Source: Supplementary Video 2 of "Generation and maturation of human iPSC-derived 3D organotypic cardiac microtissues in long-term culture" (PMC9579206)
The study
The authors differentiate human induced pluripotent stem cells towards the cardiac lineage in a 2D monolayer by modulating WNT signalling with small molecules. On day 15 they dissociate the cells and let them aggregate in round-bottom ultra-low-attachment plates without any external scaffold. They then keep the 3D microtissues in static culture for weeks to months and study their composition, structure, metabolism and function.

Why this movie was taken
It is part of the basic description of long-term cultures. It shows one live, untreated microtissue at day 107 under a light microscope, in transmitted light, in a single grey-scale panel. There is no fluorescent marker; the microtissue appears as a dark body on a brighter background. Which of the two iPSC lines was used is not stated. Frame interval and real duration are not stated, and no clock is printed; many frames are duplicates. Printed scale bar 100 µm.

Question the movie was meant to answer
What, if any, activity does the microtissue show at this culture age without external stimulation, and which parts of it are involved?

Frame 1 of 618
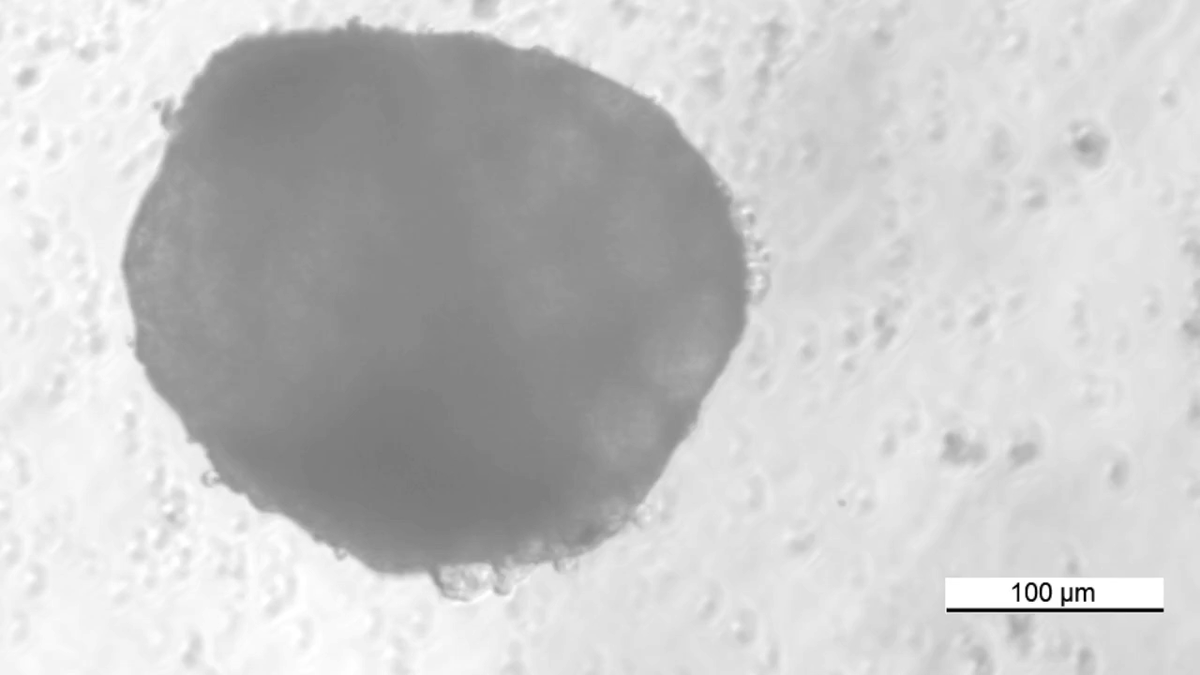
The cells of this microtissue, derived from human iPSCs steered toward the cardiac lineage, have held together without a scaffold for about three months since aggregation. They form one compact body, roughly 290 by 250 µm, with a smooth, sharply bounded edge that suggests strong cell-cell adhesion and probably cell-made matrix. Its thickness and density block most transmitted light; the paler patches near one flank are probably thinner or looser tissue, though cell types cannot be told apart here. A few rounded, refractile cells or blebs cling to the rim and look loosely attached, perhaps shed or dying.

In other iPSC-derived cardiac cultures, cardiomyocytes depolarise spontaneously because their pacemaker currents and calcium cycling are immature. Gap junctions pass each action potential on, calcium released from the sarcoplasmic reticulum engages the sarcomeres, and the tissue shortens, then relaxes as calcium is pumped away. Non-myocytes and matrix would carry that force to the surface.

With no stimulus applied, the movie asks whether such automaticity and coupling survive at day 107, and whether the whole body or only part of it shortens. This single frame shows an intact microtissue but cannot say whether it is resting or contracting, so its outline serves as the reference.

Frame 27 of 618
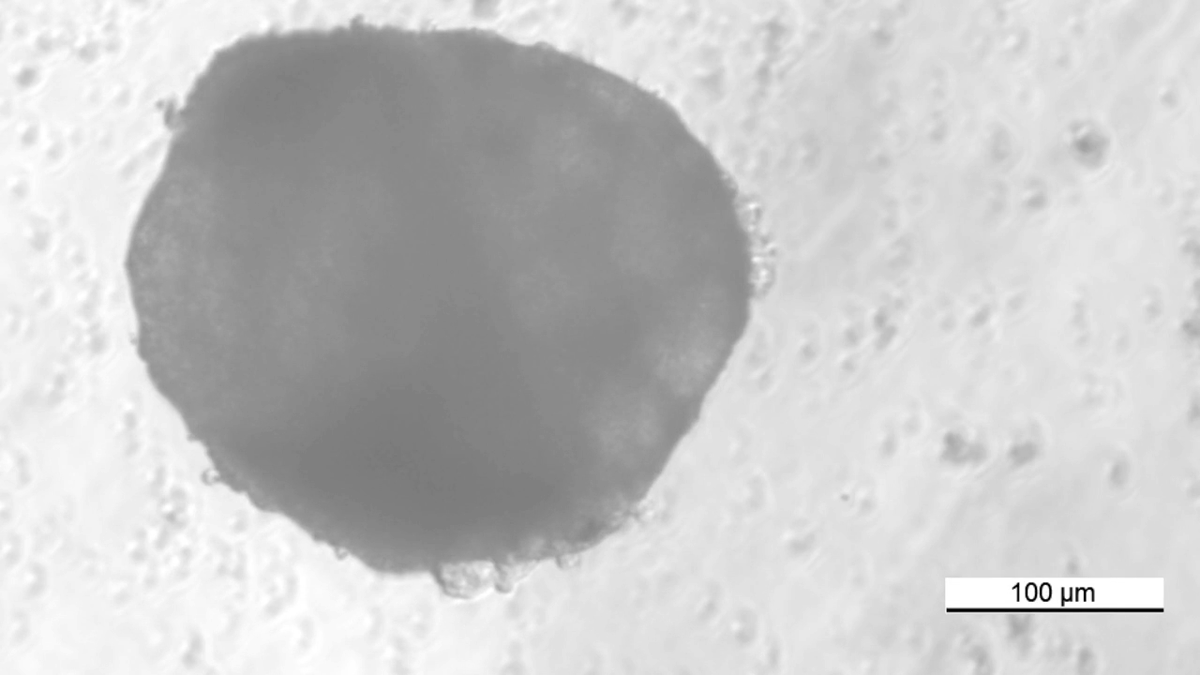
The microtissue makes one small, decaying movement early in this interval and then stays nearly still, so no complete contraction-relaxation cycle can be read yet. The flank carrying the loose refractile cells moves outward by about 2.5 µm at its upper part while those cells ride up by about 2 µm, and the opposite margin moves inward by a similar amount, so overall width barely changes. The upper margin and the lower rim with its blebs also rise by about 1 µm. The background does not move, which argues against stage drift.

Because nearly every margin takes part, the whole body is probably turning slightly as well as changing shape. One possibility is that the first frame caught the end of a beat: cardiomyocytes would be pumping calcium back into the sarcoplasmic reticulum, cross-bridges detaching, and the elastic tissue recoiling toward rest before a diastolic pause. The shrinking steps of the return suit such a tail. A passive rock or settling would look much the same. If this is automaticity, the same displacement should recur and reverse; until then, the later, steadier outline is the better provisional resting reference.

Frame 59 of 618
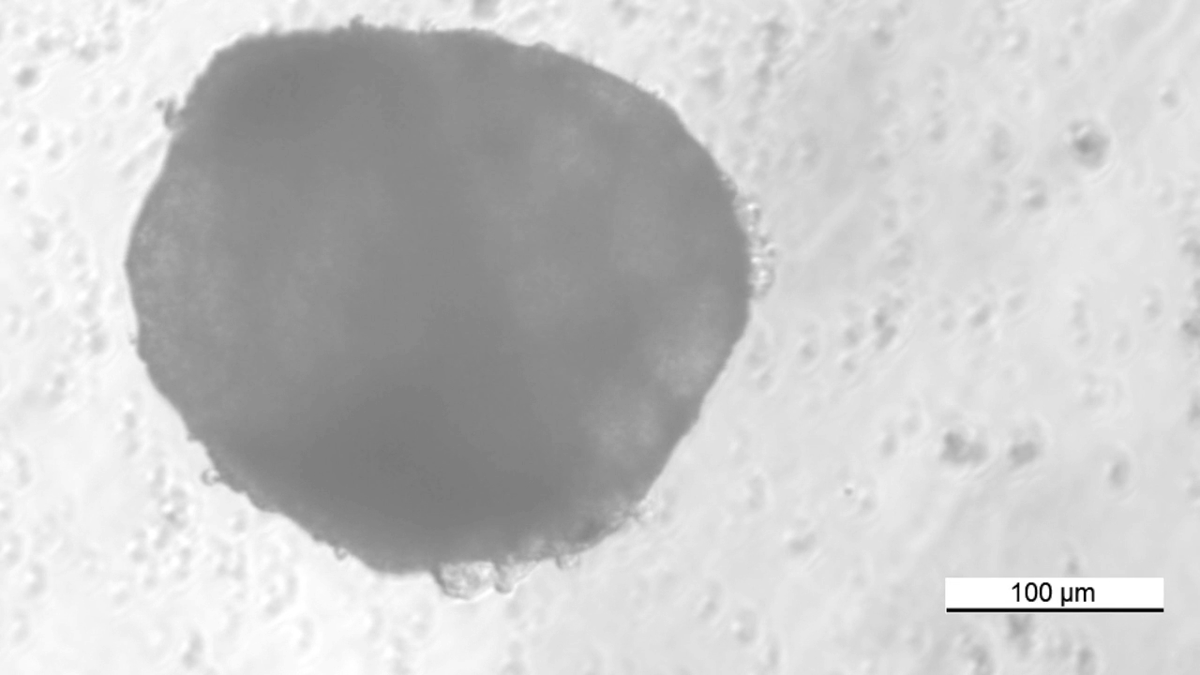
The microtissue completes one reversible contraction-like cycle with no stimulus, the recurrence that the last note required. The upper margin rises first, by about 4.6 µm, while the lower rim lifts by about 2 µm and its blebs slide some 2 µm toward the flank carrying the loose cells. That flank draws in by about 2-3 µm at once and reaches about 4 µm at its upper part only as the upper margin is already sinking. The upper margin then settles back, the loose cells dip below their resting level, and the flank returns last. The end of this return matches the first interval's shift, which was therefore probably the relaxation of a preceding beat.

The quick onset and longer tail suit a cardiac twitch: calcium release engages the sarcomeres rapidly, then calcium reuptake, cross-bridge detachment and elastic recoil restore the shape. At the height of the lift the body is about 2 µm narrower and 2 µm taller, with almost unchanged projected area, so it really deforms. Much of the displacement is nevertheless shared by the whole body, which shifts and turns by about half a degree. Background stays still. The outline cannot locate the myocytes, and one cycle cannot establish a rhythm.

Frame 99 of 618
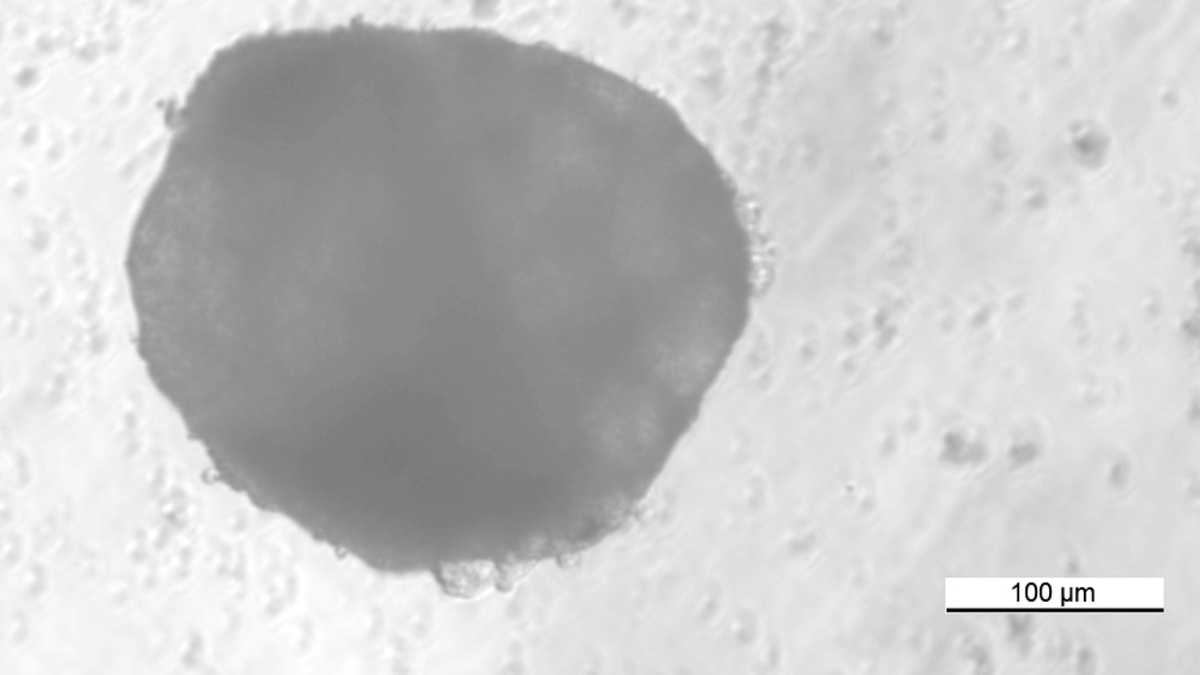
The microtissue finishes its relaxation, rests, and then takes what looks like the first small step of another contraction. The margins creep the last few tenths of a micrometre back to rest. From frame 81 the upper and lower margins are raised by about 0.5 µm, and the lower part of the flank carrying the loose cells and the lower part of the opposite margin have each drawn in by about 1 µm. The projected area shrinks very slightly. The two sides moving inward together suggests shortening rather than a roll of the whole body.

That slight deformation then stays fixed to the end, but so does a particle that otherwise drifts through the medium. The playback is therefore holding one image here, and the stillness says nothing about a sustained contraction or a long diastole.

Before it, cytosolic calcium would be low and cross-bridges mostly detached while pacemaking cells drift toward threshold. None of this is visible in transmitted light. The full pause cannot be measured from frame counts. The next image should show whether this small step grows into the same lift and flank retraction.

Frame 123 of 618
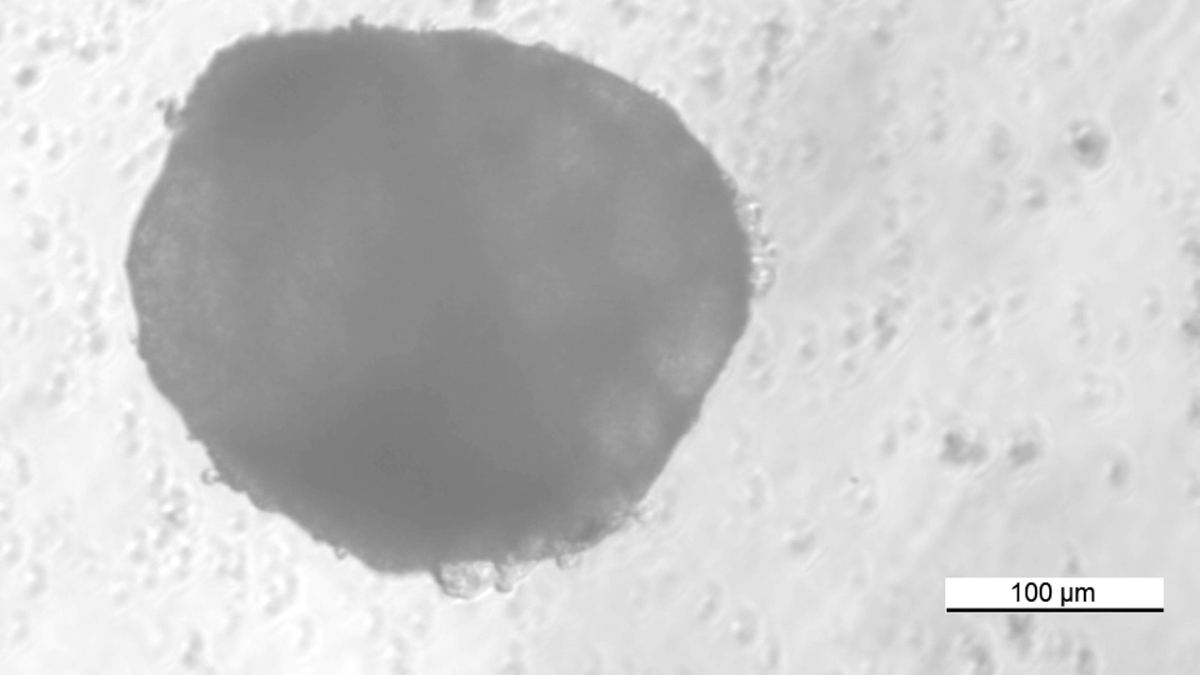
The microtissue contracts again without any stimulus and then relaxes, repeating the previous cycle's pattern, which makes spontaneous beating more likely than a passive rock. The small first step seen before now gives way to a full contraction: the upper margin is up by about 3 µm and the flank carrying the loose cells is in by about 4 µm at its upper part and 2 µm below. The lower rim lifts and its blebs slide about 1.5 µm toward that flank. By the next distinct image nearly everything has returned, with the flank last by about 0.5 µm, and the outline reaches rest by the end.

The same margins take part in the same way, and this contracted posture matches one stage of the previous beat. Coupled action potentials therefore probably activate much the same cardiomyocyte network, working against elastic tissue that restores the shape. The lower rim is not a fixed anchor, since it moves with the rest.

The relaxation looks more abrupt than before, but the playback holds some images and skips others, so neither its speed nor the preceding pause can be compared. Two full cycles do not show whether the rhythm is regular, and the outline cannot show where activation begins.

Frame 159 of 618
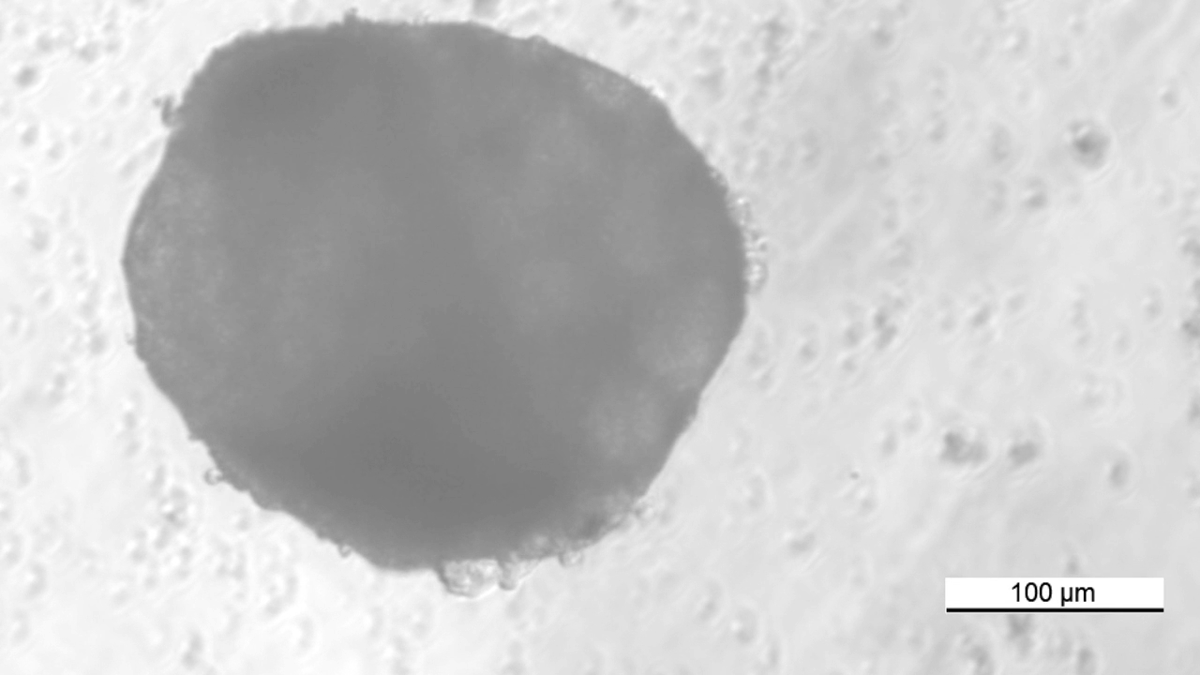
The microtissue rests for most of this interval and then contracts a third time without stimulation. It is still contracted at the last frame. The flank carrying the loose cells is drawn in by about 4 µm at its upper part and 2 µm lower down, while the upper margin is raised by about 3 µm and the upper part of the opposite margin bulges by about 2.5 µm. The lower rim lifts by about 1.4 µm, its blebs slide about 1.5 µm toward the retracting flank, and the upper shoulder's pale area stands out more.

This is the same posture as in the second beat, so much the same coupled myocyte network has probably shortened. Upper and lower margins both lift, while the blebs slide in the opposite sideways direction to the upper margin. That combination suggests a slight whole-body turn and tilt together with real shortening.

The contracted shape is shown unchanged to the end because a single image is repeated, so the hold does not show how long calcium keeps cross-bridges engaged. For the same reason the length of this pause does not bear on whether the pacemaking is regular.

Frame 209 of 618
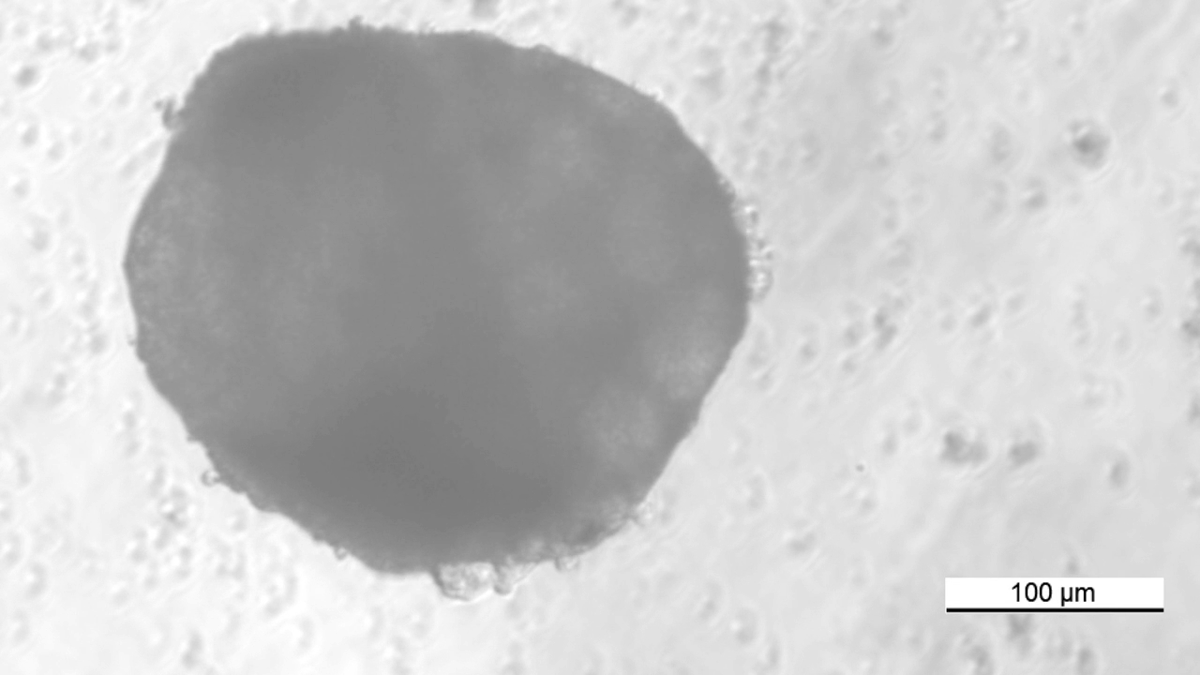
The microtissue relaxes from its third contraction, reaches rest, then contracts a fourth time without stimulation and is in late relaxation at the end. In the first relaxation the upper margin returns and even dips about 1 µm below rest while the flank carrying the loose cells is still about 2.4 µm short at its upper part; the flank then recovers. The next contraction lifts the upper margin by about 4 µm and draws the flank in by about 3 µm. Later the upper margin is again slightly below rest and the flank about 1 µm short. This order fits calcium reuptake, cross-bridge detachment and elastic recoil, followed by the body settling back.

The near-identical deformation suggests that each action potential recruits much the same coupled myocyte network, although outline motion cannot map conduction. The lower rim lifts with the upper margin, but its blebs slide sideways against it, and a pale area at the upper shoulder sharpens in contraction and fades in relaxation, which supports tilting or rotation alongside shortening.

These beats look close together, but a particle drifting in the medium advances nearly as far between them as between the first two, so the short gap is probably uneven playback rather than variable pacemaking.

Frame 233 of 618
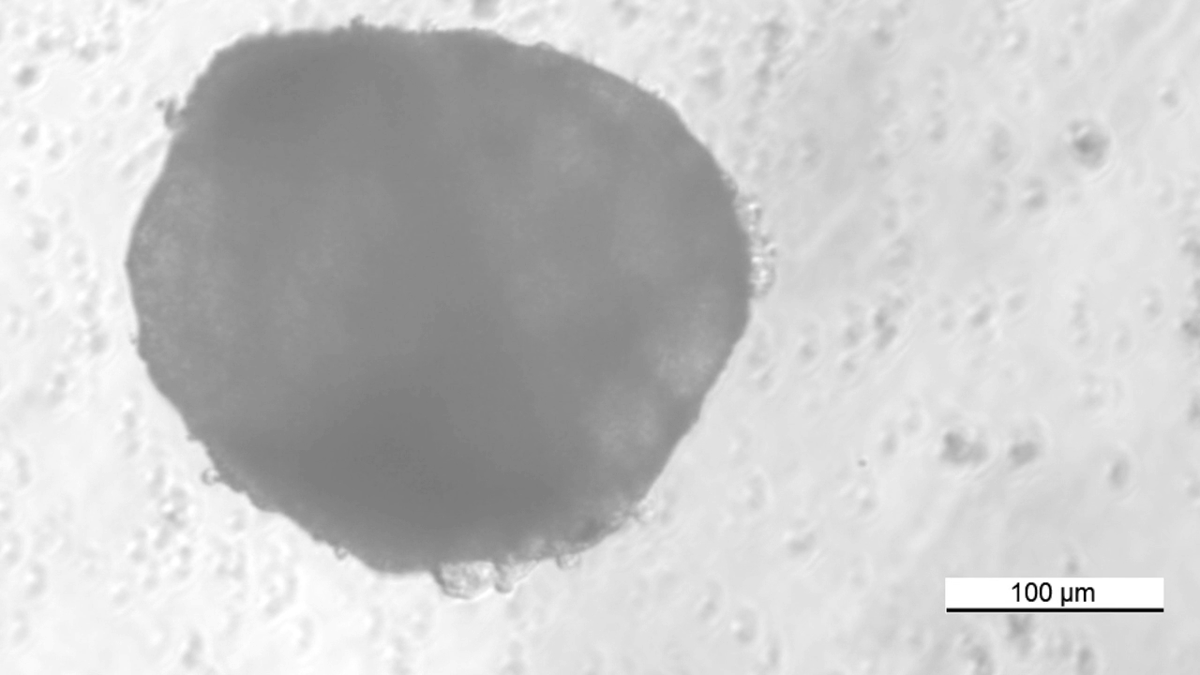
The microtissue finishes relaxing from its fourth contraction and then rests, with no new beat in this interval. The flank carrying the loose cells moves outward by roughly 1 µm, those cells ride up by a little over 1 µm, and the opposite margin comes in by about as much. The upper margin and the lower blebs also rise by about 0.5 µm to their resting level. This takes place in two shrinking steps around the middle of the interval, and the outline then holds steady.

A small, late return like this suits the tail of cardiac relaxation, when the last cross-bridges detach and stretched cells and matrix recoil viscoelastically. The opposite-sided shifts, with almost no change in width, also fit a slight roll of the whole body back to its resting position.

The quiet period is probably diastole, with pacemaking myocytes drifting toward threshold, though transmitted light cannot show that. The return to the same resting shape gives no sign of tension building up from beat to beat.

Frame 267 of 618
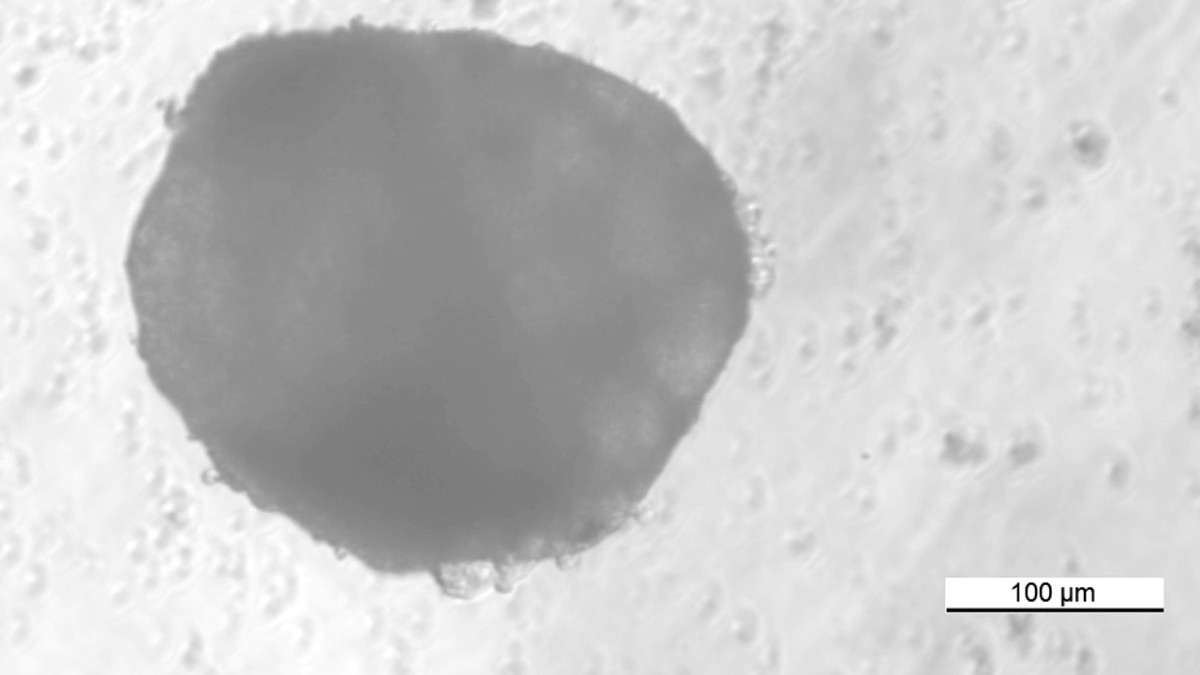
The microtissue beats a fifth time without stimulation and is almost fully relaxed by the end. After a short further rest, the upper margin is raised by about 3.7 µm with the flank carrying the loose cells drawn in by about 2 µm, and the upper shoulder's pale area sharpens. In the next distinct image the upper margin has begun to sink to about 3 µm while the flank has gone further in, to about 4 µm. The last images show nearly the resting shape.

The two margins therefore peak one after the other, as in the first beat. That order may reflect the body rolling as the coupled myocytes shorten, or regional differences in shortening; the outline cannot separate these. The blebs and lower rim again move with the rest of the body.

The raised posture is shown for a long time and the recovery seems sudden, but the drifting particle also halts and then jumps, so one image was held and later ones skipped. Neither a prolonged contraction nor a fast relaxation can be inferred. The particle's advance since the fourth beat resembles that before earlier beats, which fits a fairly steady trigger recruiting much the same network.

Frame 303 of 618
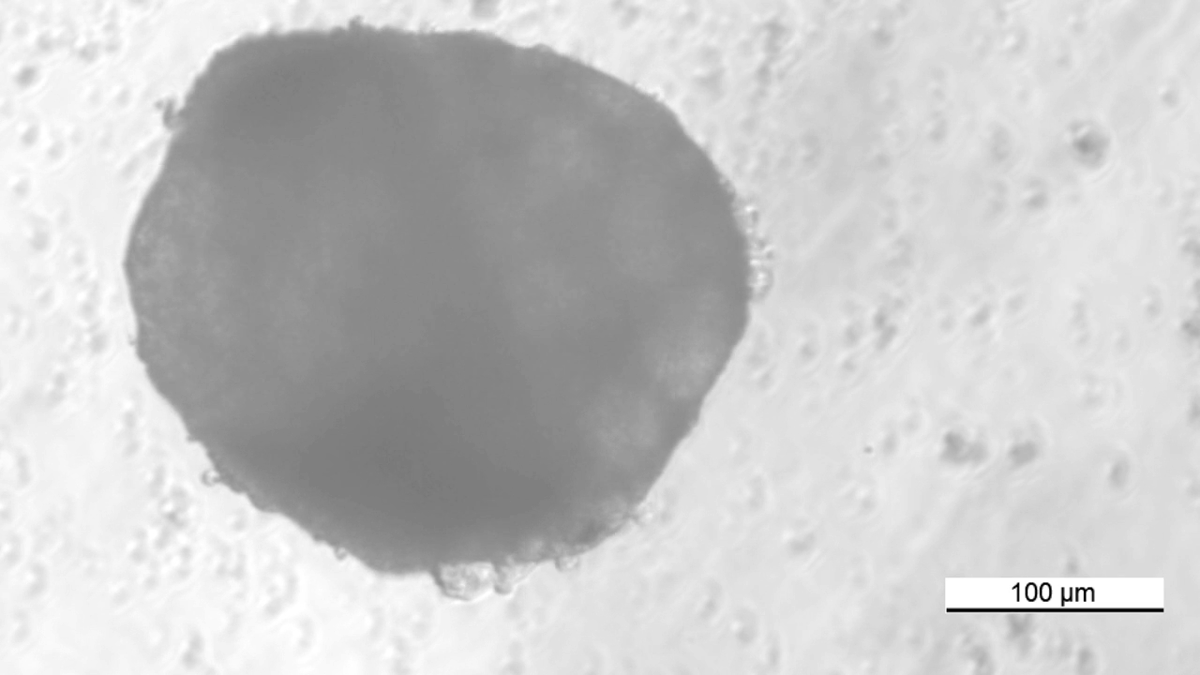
The microtissue rests, then contracts a sixth time without stimulation and is largely relaxed by the end. The contraction begins with a small step: the upper and lower margins lift by about 0.7 µm while the lower part of the flank carrying the loose cells and the lower part of the opposite margin both draw in by about 1.5 µm. The upper margin then rises by about 4.5 µm, the upper part of the flank draws in by about 2 µm, the blebs slide 2 µm toward it, and the upper shoulder's pale area sharpens.

The small first step matches the one shown before the second beat, so it is probably the real start of shortening, with both sides pulled inward before the body lifts and turns. At the end the upper margin is about 0.6 µm below rest and the flank about 1 µm short. This again places the flank last in recovery, from slower regional relaxation or viscoelastic roll-back.

The repeated sequence suggests that each spontaneous trigger recruits much the same coupled myocytes, with calcium reuptake probably restoring diastole between beats. The resting outline just before the first step shows no residual tension.

